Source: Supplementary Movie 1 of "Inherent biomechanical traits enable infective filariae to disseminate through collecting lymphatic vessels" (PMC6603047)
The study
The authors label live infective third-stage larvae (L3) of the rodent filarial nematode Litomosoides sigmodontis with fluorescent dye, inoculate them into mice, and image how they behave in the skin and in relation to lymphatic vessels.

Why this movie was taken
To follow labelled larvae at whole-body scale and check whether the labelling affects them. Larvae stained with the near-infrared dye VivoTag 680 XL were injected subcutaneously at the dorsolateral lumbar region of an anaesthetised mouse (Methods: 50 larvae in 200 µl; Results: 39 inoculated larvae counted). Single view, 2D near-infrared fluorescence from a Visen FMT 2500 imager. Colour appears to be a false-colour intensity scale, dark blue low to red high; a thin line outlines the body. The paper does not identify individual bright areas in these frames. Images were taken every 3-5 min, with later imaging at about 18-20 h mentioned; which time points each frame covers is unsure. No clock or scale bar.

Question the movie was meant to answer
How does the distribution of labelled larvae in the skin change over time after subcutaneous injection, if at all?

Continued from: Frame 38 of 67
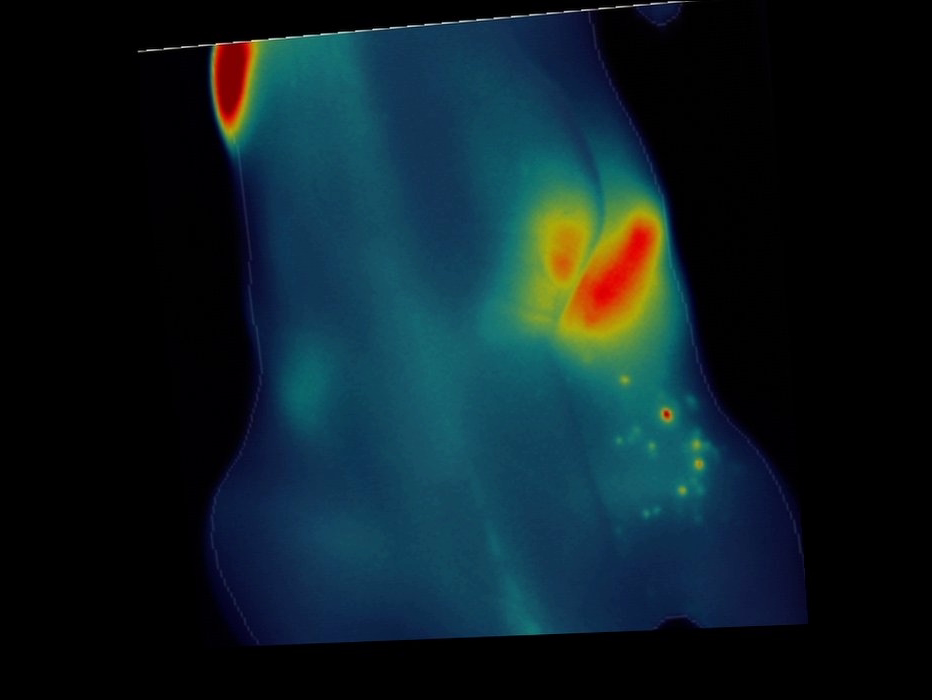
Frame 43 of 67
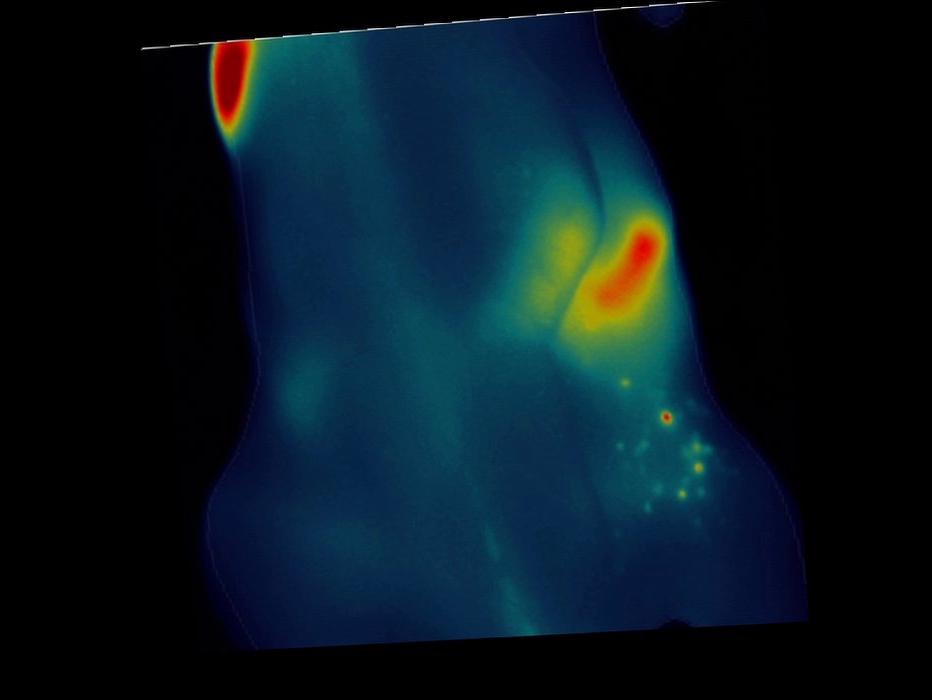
The larvae go on rearranging within the cluster, and no net migration appears. At the tailward edge, two neighbouring points separate: one moves headward past its partner, mostly early, then slows. In the middle of the cluster, two points lose their spacing and end as a small streak, as L3 would if they crawled together or one straightened. The lead focus, the point ahead of it and the brightest flank points share only a slight tailward drift, probably skin or posture, so the larger moves are probably crawling. Faint points beside the flank chain become more distinct, perhaps larvae turning or rising; I cannot tell whether one is the outlier that vanished earlier.

The presumed bowel changes abruptly during the same early step: the midline-side lobe loses its bright core and the flank band narrows, then fades at its tailward end. Peristalsis shifting fluorescent contents fits the first change better than the gradual fading described last time. The last fading comes as the whole body dims together, which is probably a change in illumination or display and says nothing about dye held by the worms.

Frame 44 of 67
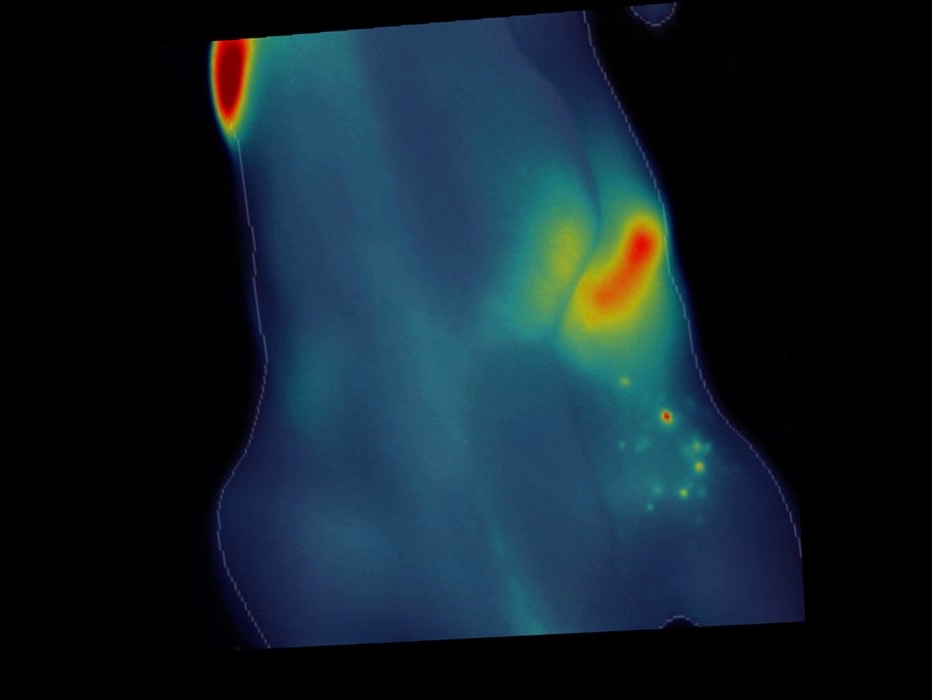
The larvae essentially hold their positions over this step. The lead focus, the point ahead of it, the flank chain and the two tailward neighbours all keep their arrangement. The midline-side and tailward points shift very slightly toward the flank while the lead focus barely moves. Together with the body outline drawing in, mostly at the opposite hip, this fits a small posture change or breath compressing the skin better than crawling. A still step does not mean the L3 have stopped, since bending or probing within a point would be hidden by scatter.

The presumed bowel also keeps its lobes, so the abrupt rearrangement described last time has not continued. The faint patch in the opposite lumbar region shifts slightly headward and inward with that body edge, as deeper tissue would if the mouse rolled a little.

A body-wide haze returns while the larvae keep their places, so it is probably a change in image overlay, and the slightly weaker contrast of the lead focus beneath it need not mean lost dye.

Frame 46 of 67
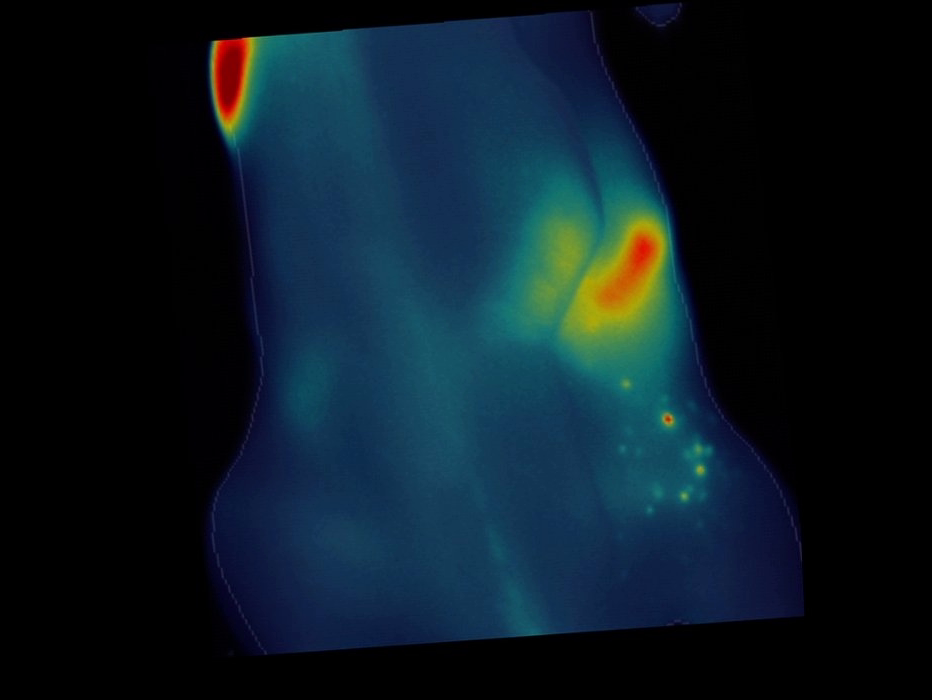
The larvae stay settled around the deposit, with no net migration. Nothing changes at first; then the lead focus, the point ahead of it, the flank chain and the tailward neighbours all shift slightly tailward together, keeping their spacing and brightness. Skin sliding under a small posture change or breath would do this. At the same moment the opposite hip widens and the faint lumbar patch there moves outward and tailward, reversing the previous shift, as expected if the mouse rolled back a little.

One change is more local. On the midline side of the cluster, a short faint streak shrinks to a dim point, and another dim point becomes visible just headward of it. Two touching L3 parting, or one curling or sinking as another rises, could explain this, but the signals are weak and the body-wide haze clears in the same step, so contrast may contribute.

The presumed bowel keeps its lobes and moves only slightly, so no new peristaltic rearrangement is visible.

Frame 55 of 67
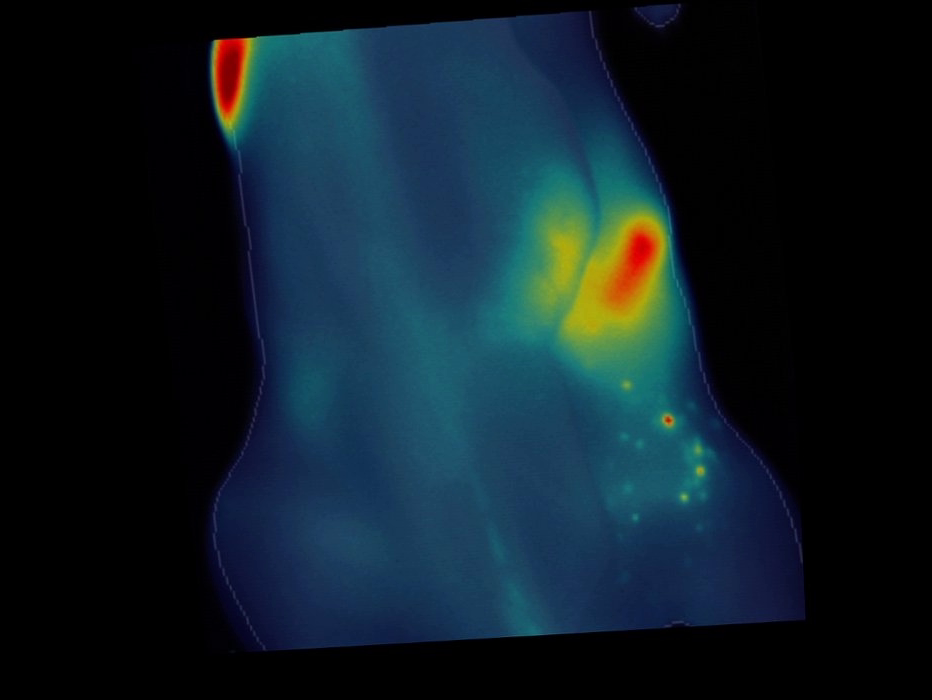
Some larvae are crawling again, so the recent stillness was a pause. One of the two neighbours at the tailward edge moves gradually toward the midline and slightly tailward, about a body length judging by the mouse's width. On the midline side of the cluster, one dim point appears nearly a body length farther headward in the very first step and then stays there; another near it holds its place until late and then shifts headward by about half as much. The first shift could also be two touching worms changing their overlap. The lead focus, the point ahead of it and the brightest flank points hardly move, so skin stretch is an unlikely cause. L3 pushing through loose connective tissue in their own directions fits better, and no shared route appears.

The other tailward neighbour fades from its place while a faint point appears closer to the midline; it may have crawled there, or one larva sank as another rose. A few weak flank-chain points also fade, perhaps larvae turning or going deeper.

The presumed bowel brightens early in both lobes, then partly dims as its flank band narrows. This transient fits peristalsis or loops briefly pressing nearer the skin, and no larval points enter or leave it.

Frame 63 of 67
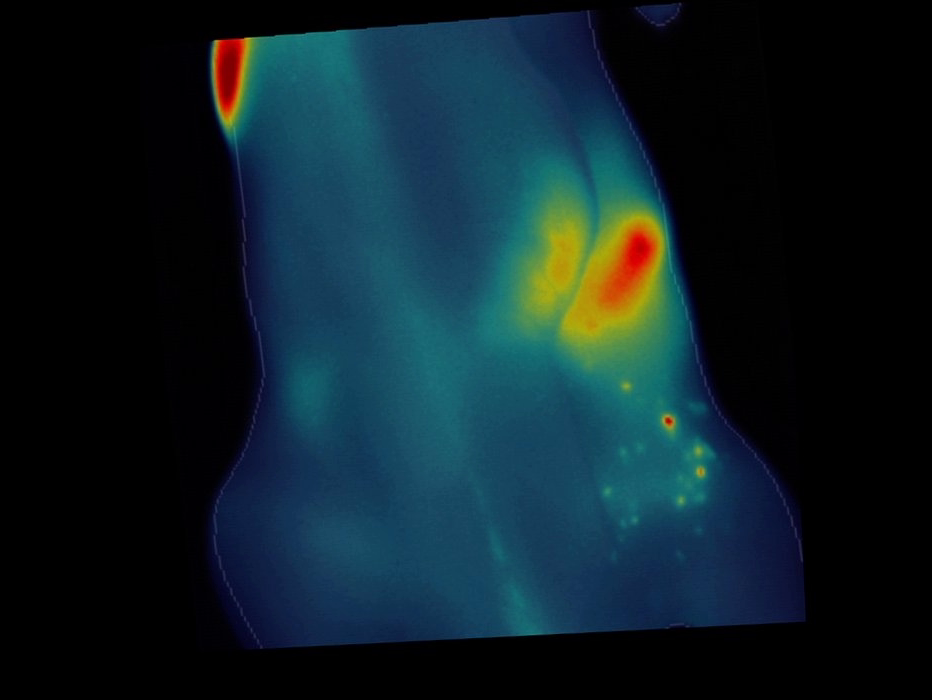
The larvae make larger excursions from the cluster than in the last interval, then mostly come back. On its midline edge, a point moves outward by more than a body length, fading and then brightening, and over the last three frames a point moves back by about the same distance; its intermediate positions suggest one L3 probing outward and turning round. At the flank edge, a point appears farther tailward early and is close to its former place a frame later, another possible out-and-back move. Well tailward of the cluster, toward the thigh, a faint point brightens midway and shifts before weakening, so at least one larva probably lies outside the main group. A close pair also resolves at the tailward edge, as parting worms would. The lead focus, the point ahead of it and the brightest flank points stay almost fixed, so moving skin is an unlikely cause. With minutes between images, identities remain inferred, and no shared direction or route toward a vessel emerges.

Both presumed bowel lobes brighten together midway, as the opposite lumbar patch and the rest of the trunk dim, then partly subside. A slight roll or a change in display contrast fits this as well as peristalsis.

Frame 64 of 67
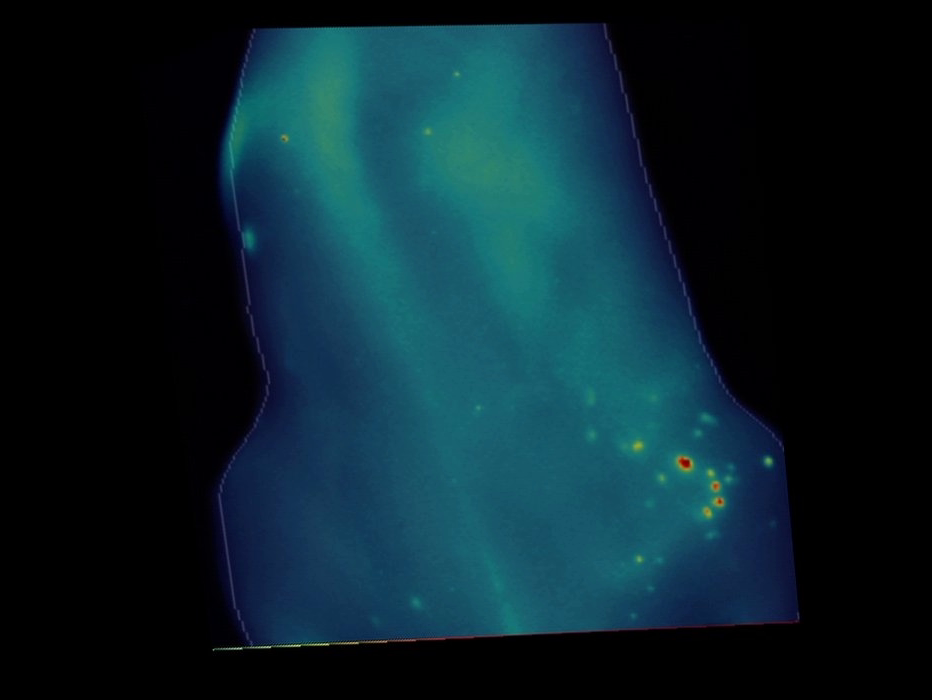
Many larvae remain in the lumbar skin near the injection site, with a few points farther out than before. The complete change in posture and bowel signal points to a long gap, probably the later session at about 18-20 h. The strongest focus, a bright point toward the midline and head from it, and a chain of bright points on its flank side recur in much the same order as before, rotated and squeezed as a new posture might do, so some larvae may have stayed put for hours. The fit is loose, however, and no single worm can be matched with confidence. Around this core, points lie toward the midline, tailward and out on the thigh, so the overall spread is only modestly wider; continued short excursions could produce this, though repositioned skin contributes. Small points also lie near the midline, in the opposite hindquarter and far headward across the trunk. Some may be long-distance migrants, but specks on the fur or skin could look the same, and no trail shows a lymphatic route. The compact, still intense points argue against wholesale dye loss, although the display scale may differ.

Both flank lobes and most of the opposite flank patch have gone, leaving broad haze. Chlorophyll in ordinary chow makes the mouse gut fluoresce under 670 nm light (PMC10075996), so contents passing on would explain the loss, strongly supporting bowel over a larval pocket.

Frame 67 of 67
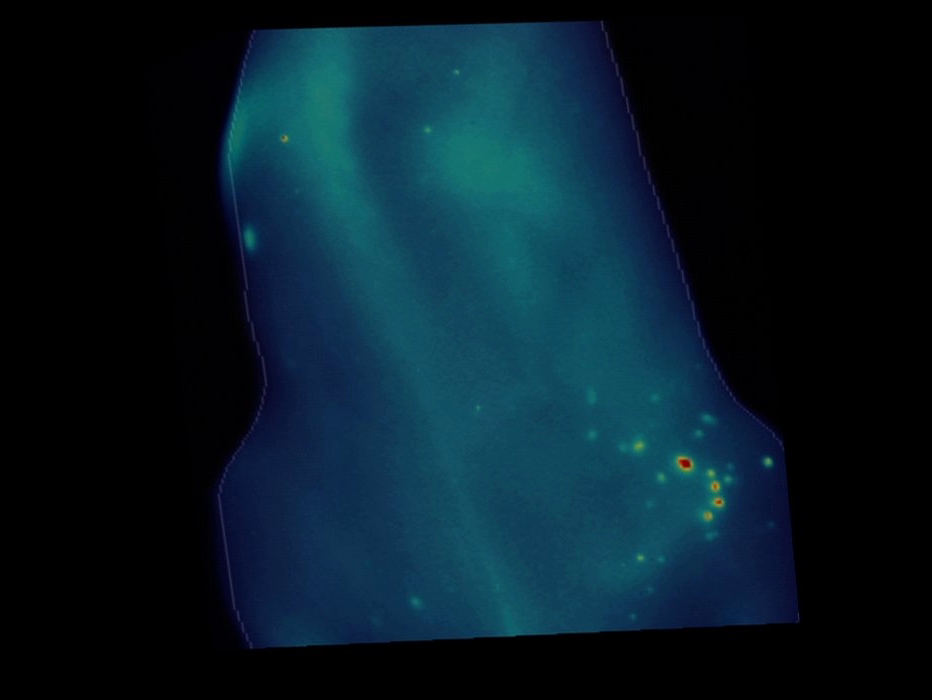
The larvae pause again, so within this late session they rearrange much less than in the early bouts. The strongest focus, the flank chain and the thigh point keep their places. At most, the tailward member of the chain edges away from its neighbour, and several faint points on the midline side lose contrast along with the haze around them. L3 may still be bending or probing within the scatter-blurred spots, so stillness does not show that they have stopped or died.

The trunk haze fades mostly in the first step while keeping its broad pattern, so an illumination or display change is likelier than moving bowel contents, though slight bleaching could add to it. The far headward points also stay fixed. The brightest has a mottled core unlike the smooth larval spots, so it may be surface debris, but its width falls within the range of spots near the deposit. The others look smooth, so none of these points can be confirmed or excluded as a long-distance migrant.

Overall, these frames support local, undirected spread from the deposit, with many larvae still in the lumbar region at the end and no lymphatic route resolved.

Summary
Infective *Litomosoides sigmodontis* L3 are motile worms that must push through skin connective tissue to reach vessels. Their VivoTag label, probably on the cuticle, reports position but not viability. At the start (frame 1) they lay packed in one compact deposit in the lumbar skin near the hindlimb. The deposit broke into separate points by frame 9, mostly in frames 2-7, probably through larval crawling helped by spreading fluid and moving skin. From frame 9 to about 55 the overall spread stayed nearly constant while larvae made short, undirected excursions separated by pauses. The clearest were an outlier moving outward (frames 11-19), the strongest focus making a round trip (11-19), and that focus then moving headward and stopping (21-23). Excursions at frames 56-63 reached farther out, and some turned back. After an apparent long gap (frame 64), probably the 18-20 h session, a similar core of bright points remained lumbar with a few points farther out; little moved through frame 67. The large flank lobes changed shape without shedding points, then vanished, so they were probably bowel. At one image every 3-5 min, frames 1-63 would span about 3-5 h if no images were skipped.

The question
The movie answers this partly. Labelled larvae went from one compact deposit to a scattered field of points, the field then held its size for most of the first session, and it was only modestly wider in the late session. Frames 1-9 show the main dispersal, 19 and 25 the best evidence of independent crawling, 46 a pause, and 64-67 the late distribution. Posture changes and injected fluid could account for part of the early and late spread. Distant late specks are not proven migrants, and no lymphatic route is resolved. Without unlabelled larvae for comparison, the movie cannot show whether labelling affects them, although localized bright signal clearly persists.

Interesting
1. Dispersal was fastest early (frames 1-9), then slowed to local rearrangement. Larvae may scatter on warming or while fluid loosens the tissue, then search locally. I am moderately sure of the pattern but not the cause. Injecting heat-killed labelled larvae or beads, and varying the volume, would separate crawling from fluid transport.

2. Neighbouring larvae behaved differently: the lead focus moved roughly 2-3 mm within two imaging intervals, then stopped, while nearby points stayed put (frames 19-29). In freshly cut subcutaneous tissue some L3 covered 8 mm in 30 s (PMC1177976), so net displacement here is slow, and a worm could also travel and return, or swap places with another, unseen between images. This could reflect burst-and-pause searching, tissue barriers or differences in vigour. I am fairly sure of independent movement, less so that single worms were followed. Intravital microscopy with labelled collagen and lymphatics would test this.

3. Fewer distinct points are visible than the 39 larvae counted: about 12-20 around the deposit through most of the movie, and just over 20 late. Some worms may overlap, lie deeper, label weakly or have left the skin; in other work L3 appear in lymphatics from hours after infection (PMC5438187). I am confident of the shortfall but cannot choose a cause. Late dissection, counting larvae in skin, lymph nodes and pleural cavity, would resolve it.

